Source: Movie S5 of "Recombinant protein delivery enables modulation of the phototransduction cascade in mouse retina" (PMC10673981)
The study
The authors give recombinant human GCAP1, a calcium-sensing protein that regulates retinal guanylate cyclase (GC1), either free or packed in liposomes, to cultured cells and to mouse retinas, and ask where it goes and what it does.

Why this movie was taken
It is the liposome test in the simplest system, live HEK293 cells stably expressing an eGFP-GC1 fusion protein (the "mGFP" line, meant to label membranes; green). The cells were incubated with 100 µl of 4.3 nM liposomes loaded with GCAP1 tagged with the far-red dye CF640R (red). The paper attributes the diffuse red background to phenol red in the medium. Single merged confocal view, 40x objective. The caption says imaging at 24 h with snapshots every 30 min, but the file has only about 10 frames and no clock, so the time of each frame is unsure. Scale bar 30 µm.

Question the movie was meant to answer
Where is the red signal relative to the green cells, and do its position and pattern change over time?

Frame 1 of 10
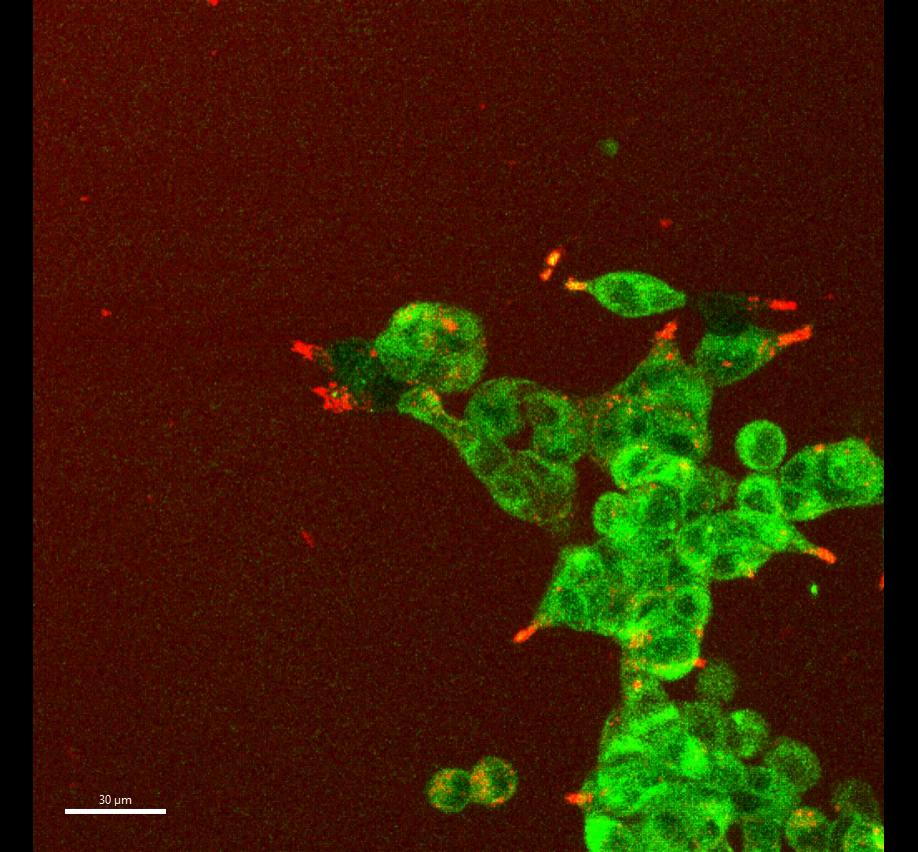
These HEK293 cells carry eGFP-GC1, a transmembrane guanylate cyclase whose cytosolic domains GCAP1 regulates: in photoreceptors, GCAP1 stimulates cGMP synthesis when calcium falls and restrains it when calcium rises. A soluble protein should cross the plasma membrane poorly, so the experiment asks whether liposomes bring CF640R-GCAP1 to the cells, and whether it stays at the surface, enters vesicles or reaches the cytosol.

The cells form a cohesive cluster with tapered processes at its free edges. eGFP-GC1 fills the cytoplasm around dark nuclei rather than only outlining cells, suggesting that much of it sits in internal membranes, probably ER, where tagged GC1 mostly lies in other HEK293 work (PMC7939455). Expression varies, and a few cells are nearly unlabelled.

GCAP1 has already associated with the cells, most strongly at the tips of outward-facing processes, with smaller puncta over cell bodies. In the companion movie of the same line, free GCAP1 also gathers at cell edges and on bare substrate, starting from almost none, so tip deposits need no liposome and this first frame is probably not time zero. Weakly expressing cells also carry bright tips, so abundant GC1 is probably not required. The deposits could be liposomes or released protein on membrane or adhesive material. The puncta suggest endocytosis, but one optical plane cannot exclude surface attachment. The dim cells look much darker than the medium, arguing against abundant diffuse GCAP1 in their cytosol.

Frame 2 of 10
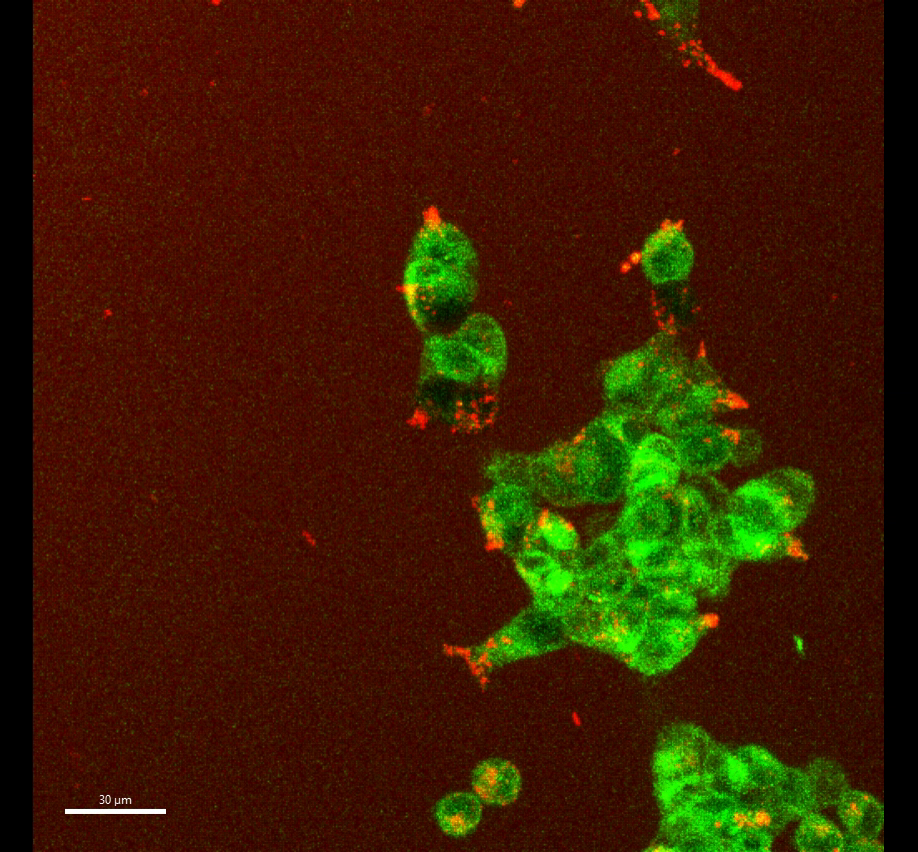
The HEK293 cells are remodelling their contacts and carrying GCAP1 with them. The bridge between the upper and lower clusters has parted, a left-hand group has pulled away and become more compact, and a new cell enters at the top. Several clumps on the bare substrate have stayed put, so the cells moved rather than the field. Such extensive change between frames suggests a long interval, and individual cells are hard to match.

GCAP1 still marks free edges, now often as short caps or branched tips, so the deposits probably travel with protruding and retracting membrane. Weakly expressing cells now show many discrete puncta, and the isolated pair has larger patches over its cell bodies. This fits endocytic uptake and vesicle clustering, although surface material or a different optical plane remains possible. The dim cells' interiors stay dark between puncta, giving no sign of substantial cytosolic release.

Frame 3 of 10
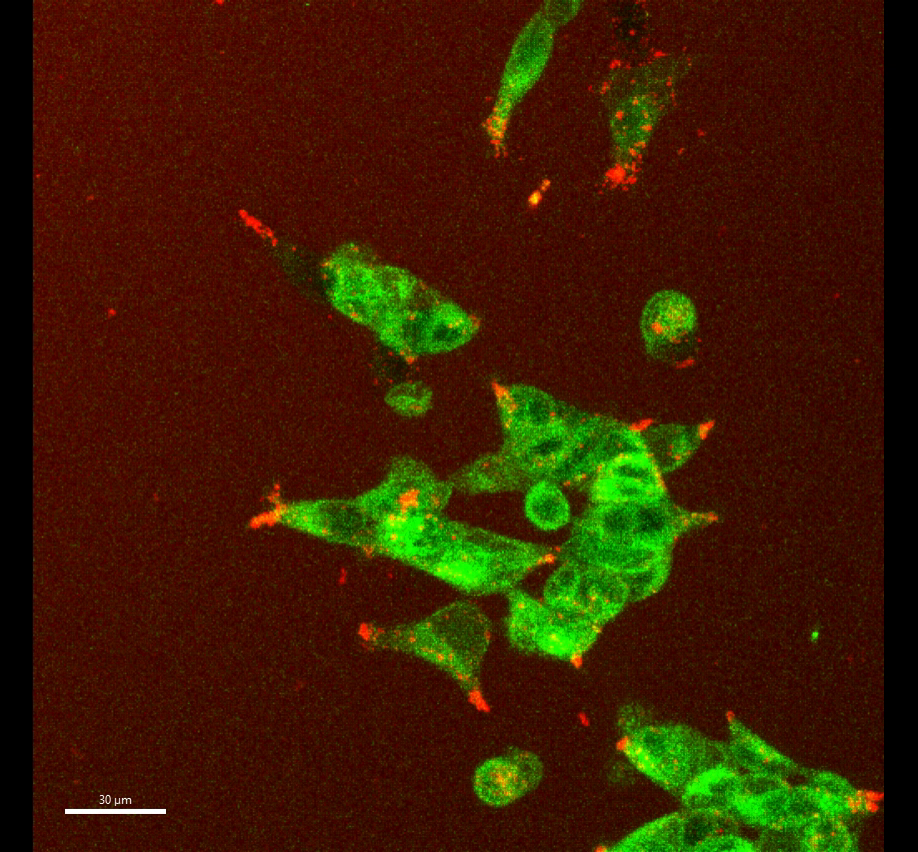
The HEK293 cells are loosening the main cluster: its left arm has stretched into elongated cells, an inner gap has widened, and a cell below now stands apart with two tapered processes. GCAP1 caps both of these processes, and another cap marks a tip pointing across the gap at a neighbour. Accumulation therefore goes with tapered ends in general, not just the cluster's outer edge or one leading end. The nearly unlabelled cell on the upper-left group has a long GCAP1-rich tip, again arguing that abundant GC1 is not required.

The round cell in the gap has almost no GCAP1, but two isolated round cells, one above the cluster and one below it, hold GCAP1 patches, so rounding alone does not decide the load. A two-lobed clump on bare substrate near the top carries both GCAP1 and eGFP-GC1. A clump of the same form lay free in frame 1 and touched a rounded cell in frame 2, tens of micrometres from here; if it is the same one, it is a loose cell fragment or aggregate that cells pick up and drop.

Larger GCAP1 patches over some bodies, including one in the left arm, could be clustered endosomes or surface deposits. Cytosol between puncta still shows no clear diffuse GCAP1.

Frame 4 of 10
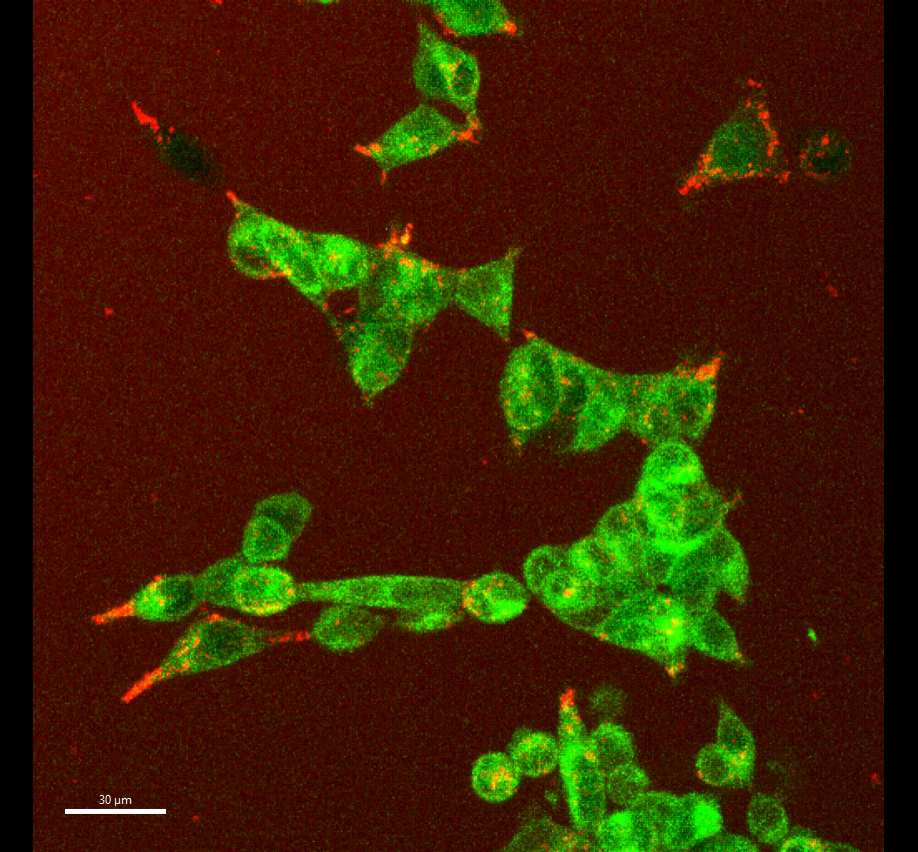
The HEK293 cells are dispersing further, and GCAP1 spreads along their processes as these lengthen. The left arm has drawn out into a chain one to two cells wide, the upper group has rearranged, and its nearly unlabelled neighbour now stands apart, still carrying GCAP1 at its far end. What is probably the same two-process cell has shifted tens of micrometres, again suggesting hours between frames. GCAP1 now coats much of both its processes, so tip caps probably redistribute or grow as membrane stretches.

The triangular cell at upper right carries GCAP1 mainly along its margin, favouring surface-bound liposomes or peripheral vesicles there. The compact cluster shows mostly small puncta, perhaps because packed cells expose fewer free edges. Two substrate clumps near cells that moved are gone while one farther left remains, so cells may gather deposits, though detachment is possible.

The detached dim cell's body stays darker than the medium: still no sign of substantial cytosolic release.

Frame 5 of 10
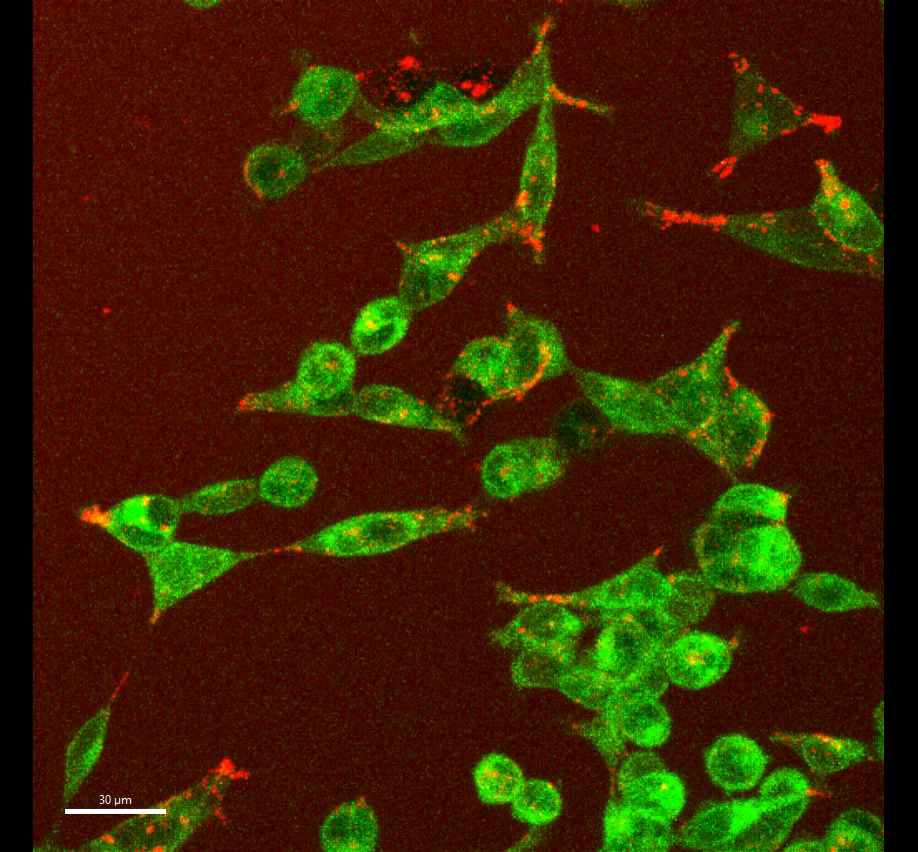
The HEK293 cells are breaking up the compact cluster into smaller groups and spindle-shaped cells, and GCAP1 marks many, though not all, of their free processes. A process now extending from the remaining cluster carries a row of GCAP1 deposits, while its packed neighbours keep mostly small puncta, which supports the idea that exposed edges gather more; yet a tapered cell just beside the cluster has almost none at its end, so a free process is not enough. At upper right, what is probably the same triangular cell has swapped its marginal GCAP1 for caps at its corners, as if surface-bound or peripheral deposits were swept to the tips while the edges pulled in. Thin GCAP1-bearing threads, one between two cells at left and one from a spindle cell below, are probably retraction fibres or tethers.

Two nearly unlabelled cells at the top carry large GCAP1 patches among smaller puncta. These could be merging or clustered endosomes, though they may be newcomers rather than cells changing. Their bodies remain darker than the medium between patches, so GCAP1 still looks confined to deposits or vesicles, with no visible cytosolic release.

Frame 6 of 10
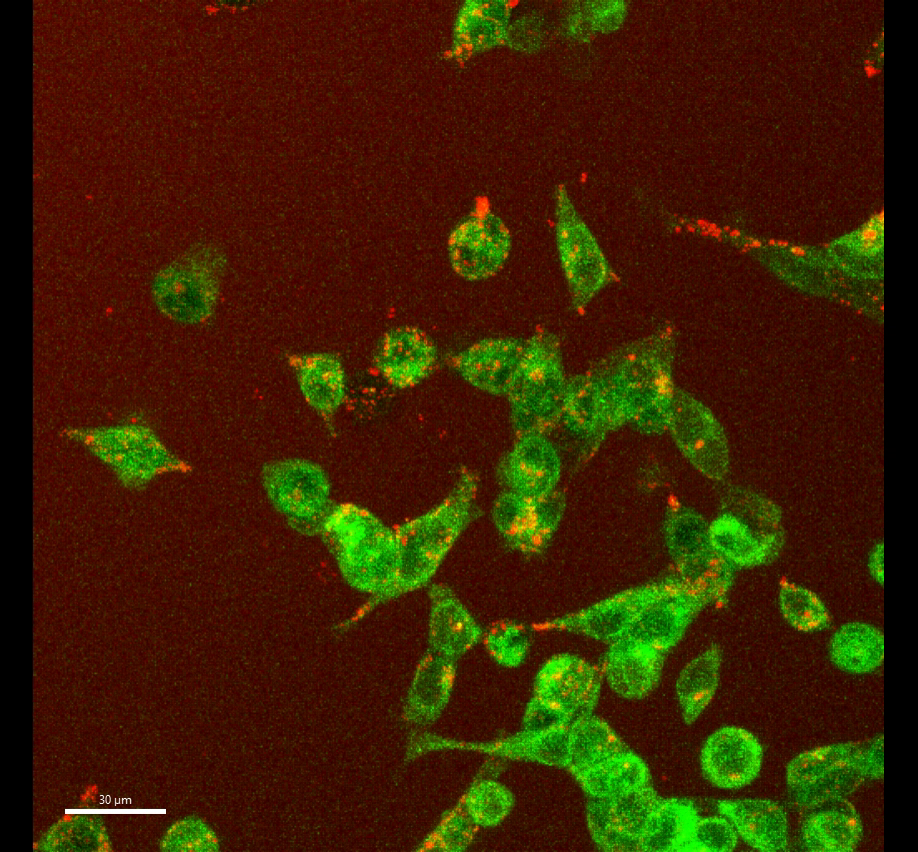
GCAP1 is now found more often over cell bodies, as well as on processes: the share of its deposits lying more than 3 µm inside labelled outlines has risen from about one-fifth in the previous frame to two-fifths. Many eGFP-GC1 cells carry scattered puncta, and one at the lower end of the central group holds a large, dense patch. This fits endocytosed liposomes gathering in endosomes or lysosomes, probably near the nucleus, though surface clusters or a shifted optical plane could look similar. A clump on bare substrate at left has stayed put, so the extensive reshuffling is cell movement; most cells cannot be matched.

Two round cells near the top of the central group are peppered with puncta, one also bearing a stubby GCAP1 cap. They may have retracted GCAP1-laden processes; other round cells still carry little. The long process at upper right persists, its GCAP1 now more beaded, suggesting discrete deposits.

The nearly unlabelled cell remains darker than the medium between its puncta, so cytosolic release is still not evident.

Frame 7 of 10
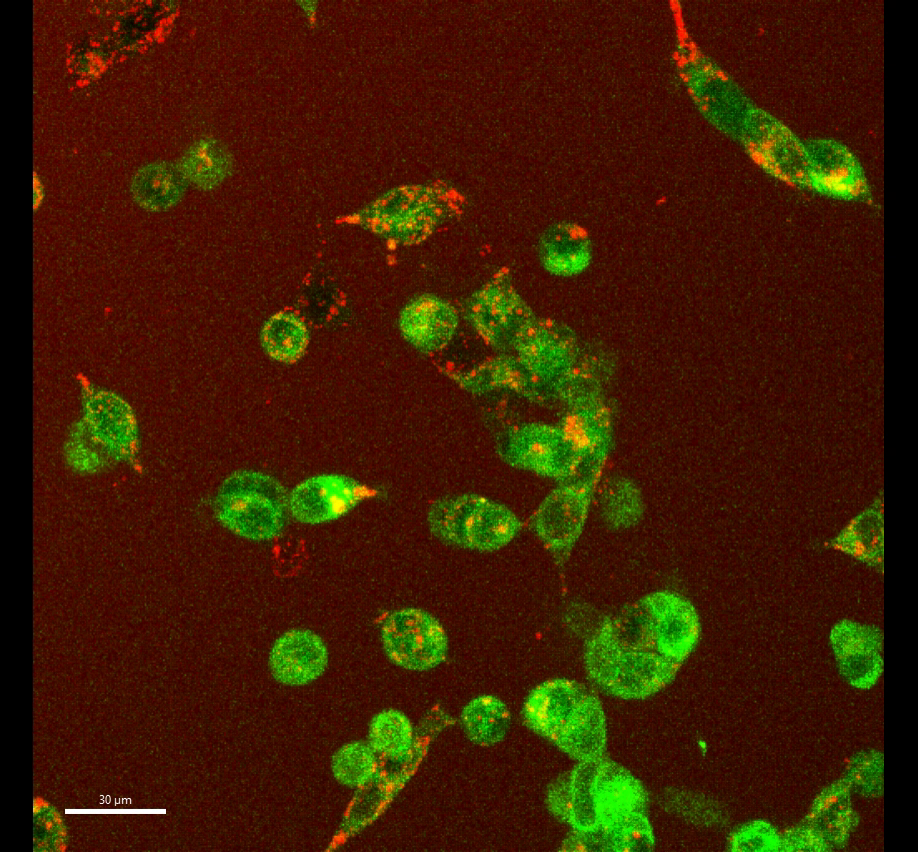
The HEK293 cells are pulling in and rounding up, and GCAP1 covers more of their bodies: deposits take up about 7% of the interior of labelled cells, against about 4% in the previous frame, although tips and nearly unlabelled cells still hold much of the total. The lower group's long processes are gone, and compact, rounded cells and pairs now occupy that area. Some could be entering or leaving division and others losing adhesion; no division is visible.

An isolated oval cell holds several GCAP1 patches well inside its outline, and a round cell nearby has similar spots. If the plane cuts through their middles, surface deposits should sit mainly at the rim, so this strengthens the case for endocytosed liposomes. Other round cells carry little, so uptake or plane varies. The remaining tapered ends, including a long one at upper right, are still GCAP1-rich.

A ragged ring of GCAP1 below a left-hand pair encloses a centre as bright as the medium, whereas the dim cells exclude it. It is therefore more likely a departed cell's footprint, or the top or bottom of a barely labelled cell, than a cell cut through its middle.

Two nearly unlabelled cells toward the upper left have dark interiors bordered by many puncta: GCAP1 there is still particulate, with no visible cytosolic release.

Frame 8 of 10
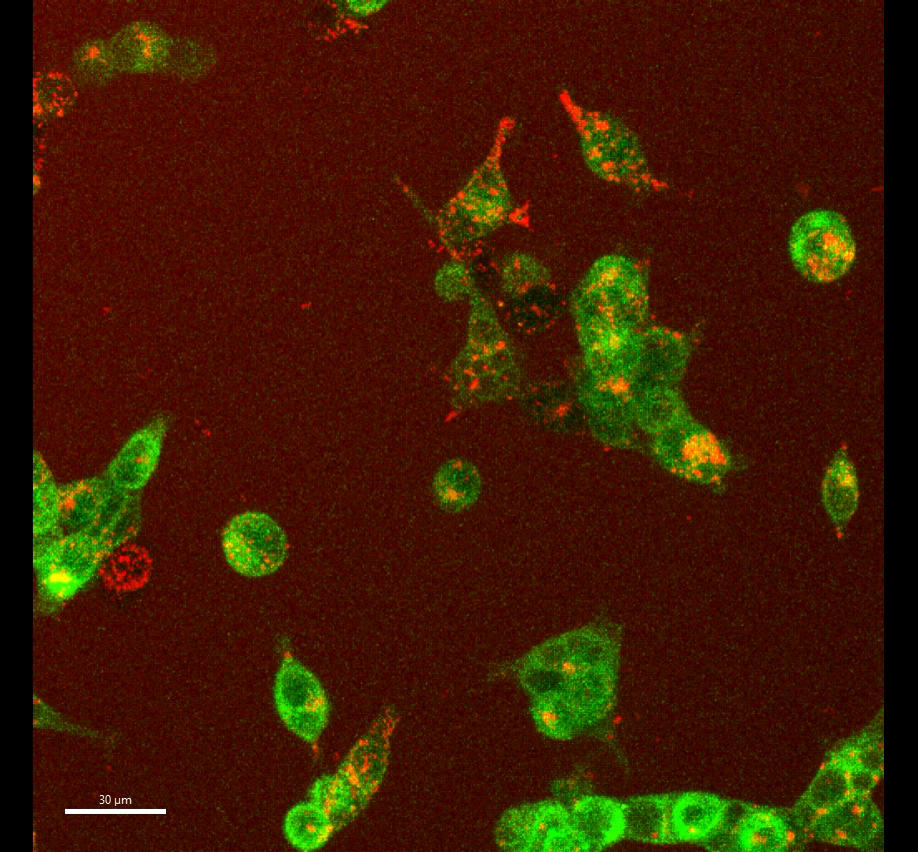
The HEK293 cells are regrouping and spreading again, while GCAP1 gathers into larger patches over their bodies: just over half of its deposits now lie more than 3 µm inside labelled outlines, against about two-fifths in the previous frame. The cell at the lower end of the central group holds a mass of packed spots about 11 µm across, and isolated round cells contain off-centre clusters within their outlines. This fits endosomes converging on a perinuclear or lysosomal region, with eGFP-GC1 membrane in the same area; overlap there does not show that GCAP1 binds GC1.

The compact lower group has put out thin processes with little GCAP1. These processes may be too new to have collected deposits, or less surface material may remain; two cells above still have heavily coated tips.

A cell-sized disc packed with GCAP1 puncta against the left group is darker than the medium between its puncta, so it is probably a barely labelled cell. Other dim cells also remain dark between puncta, without visible cytosolic release.

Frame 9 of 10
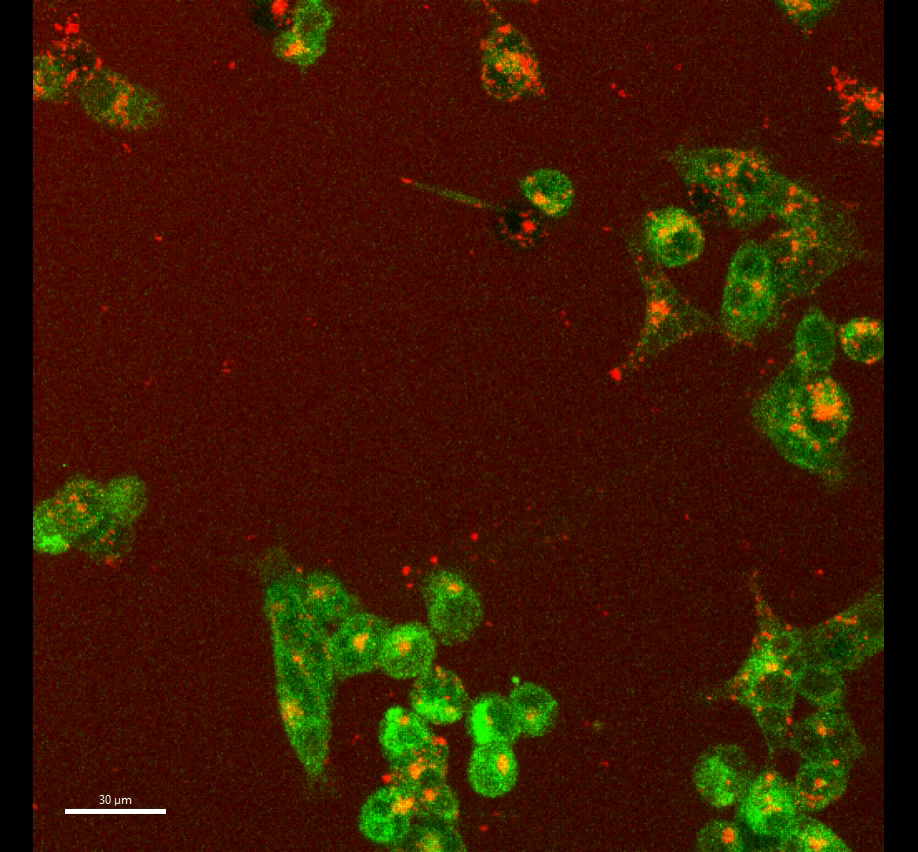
The HEK293 cells appear to be concentrating GCAP1 at one or a few sites inside each cell. In the chain of rounded cells that now occupies the lower area, many hold a single compact patch beside a dark nucleus, with few other puncta and little at the rim; the spread cell next to the chain holds more than one. Endosomes carried along microtubules toward the centrosome, where late endosomes and lysosomes often gather, would produce this, and in other work liposomes mostly end up in lysosomes (PMC11469107). Rounding may also crowd vesicles together. The pattern strengthens the case for uptake over surface binding. Some patches abut dense eGFP-GC1, probably internal membrane, but that does not show binding.

The conversion is incomplete: a triangular cell at right has both a central patch and a GCAP1-capped tip, and other cells keep scattered puncta. A faint substrate spot at left stayed put, so the cells probably moved, though most cannot be matched and the chain may include newcomers or daughters.

Nearly unlabelled cells also hold large patches in otherwise dark bodies, so abundant GC1 is not required and cytosolic release is still not visible.

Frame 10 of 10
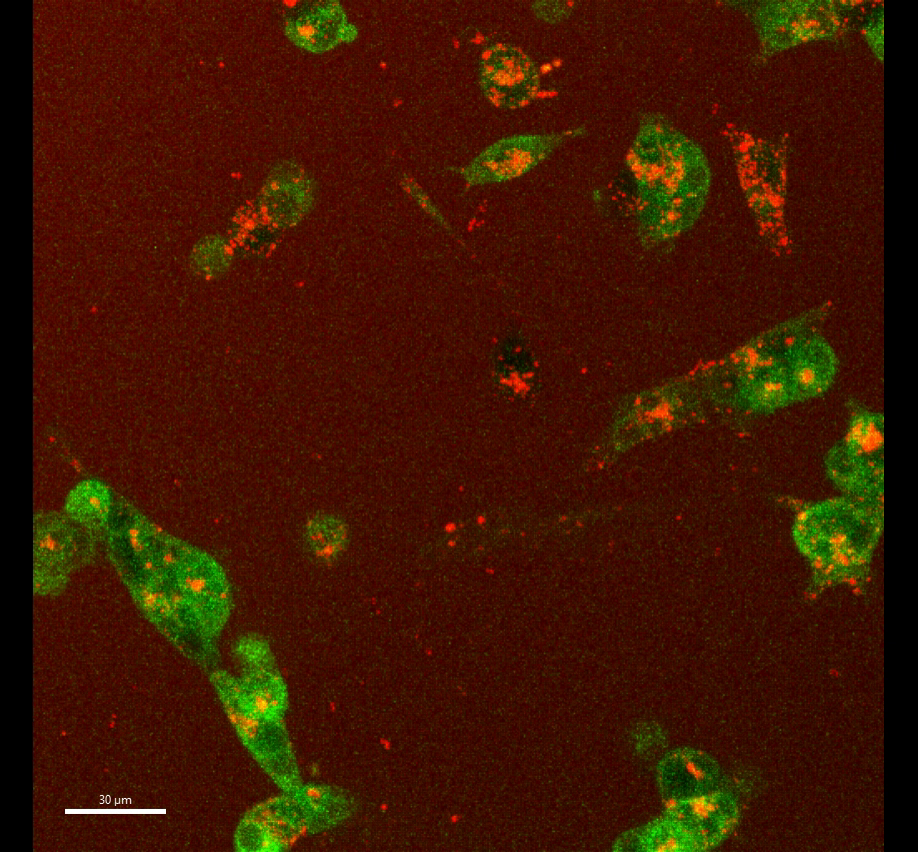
The HEK293 cells spread and disperse again, yet GCAP1 stays mainly in patches within their bodies. The chain of rounded cells has gone from the lower area and elongated cells lie toward the left. Many cannot be matched, but interior patches in spread cells, several per cell in places, make rounding alone a poor explanation and favour endosomal or lysosomal accumulation. eGFP-GC1 is about 30% dimmer than in frame 1, from bleaching, lower expression or a change of cells or plane; GCAP1 has not faded with it.

Surface-associated GCAP1 probably persists too: a round cell near the top bears GCAP1-rich stubs. A thin process has kept its tip in place but swung toward a dim cell below, probably the one it joined before, leaving an anchored retraction fibre.

A nearly unlabelled spindle cell is packed with GCAP1, and the dim cell between its puncta is only about half as bright as the medium. Over the movie, deposits lying more than 3 µm inside labelled cells rise from about a quarter of the total to about half, and cover about 14% of that interior instead of 2%. GCAP1 thus shifts from mostly process tips toward particulate, probably vesicular, deposits. That supports uptake, but shows neither cytosolic release nor GC1 binding.

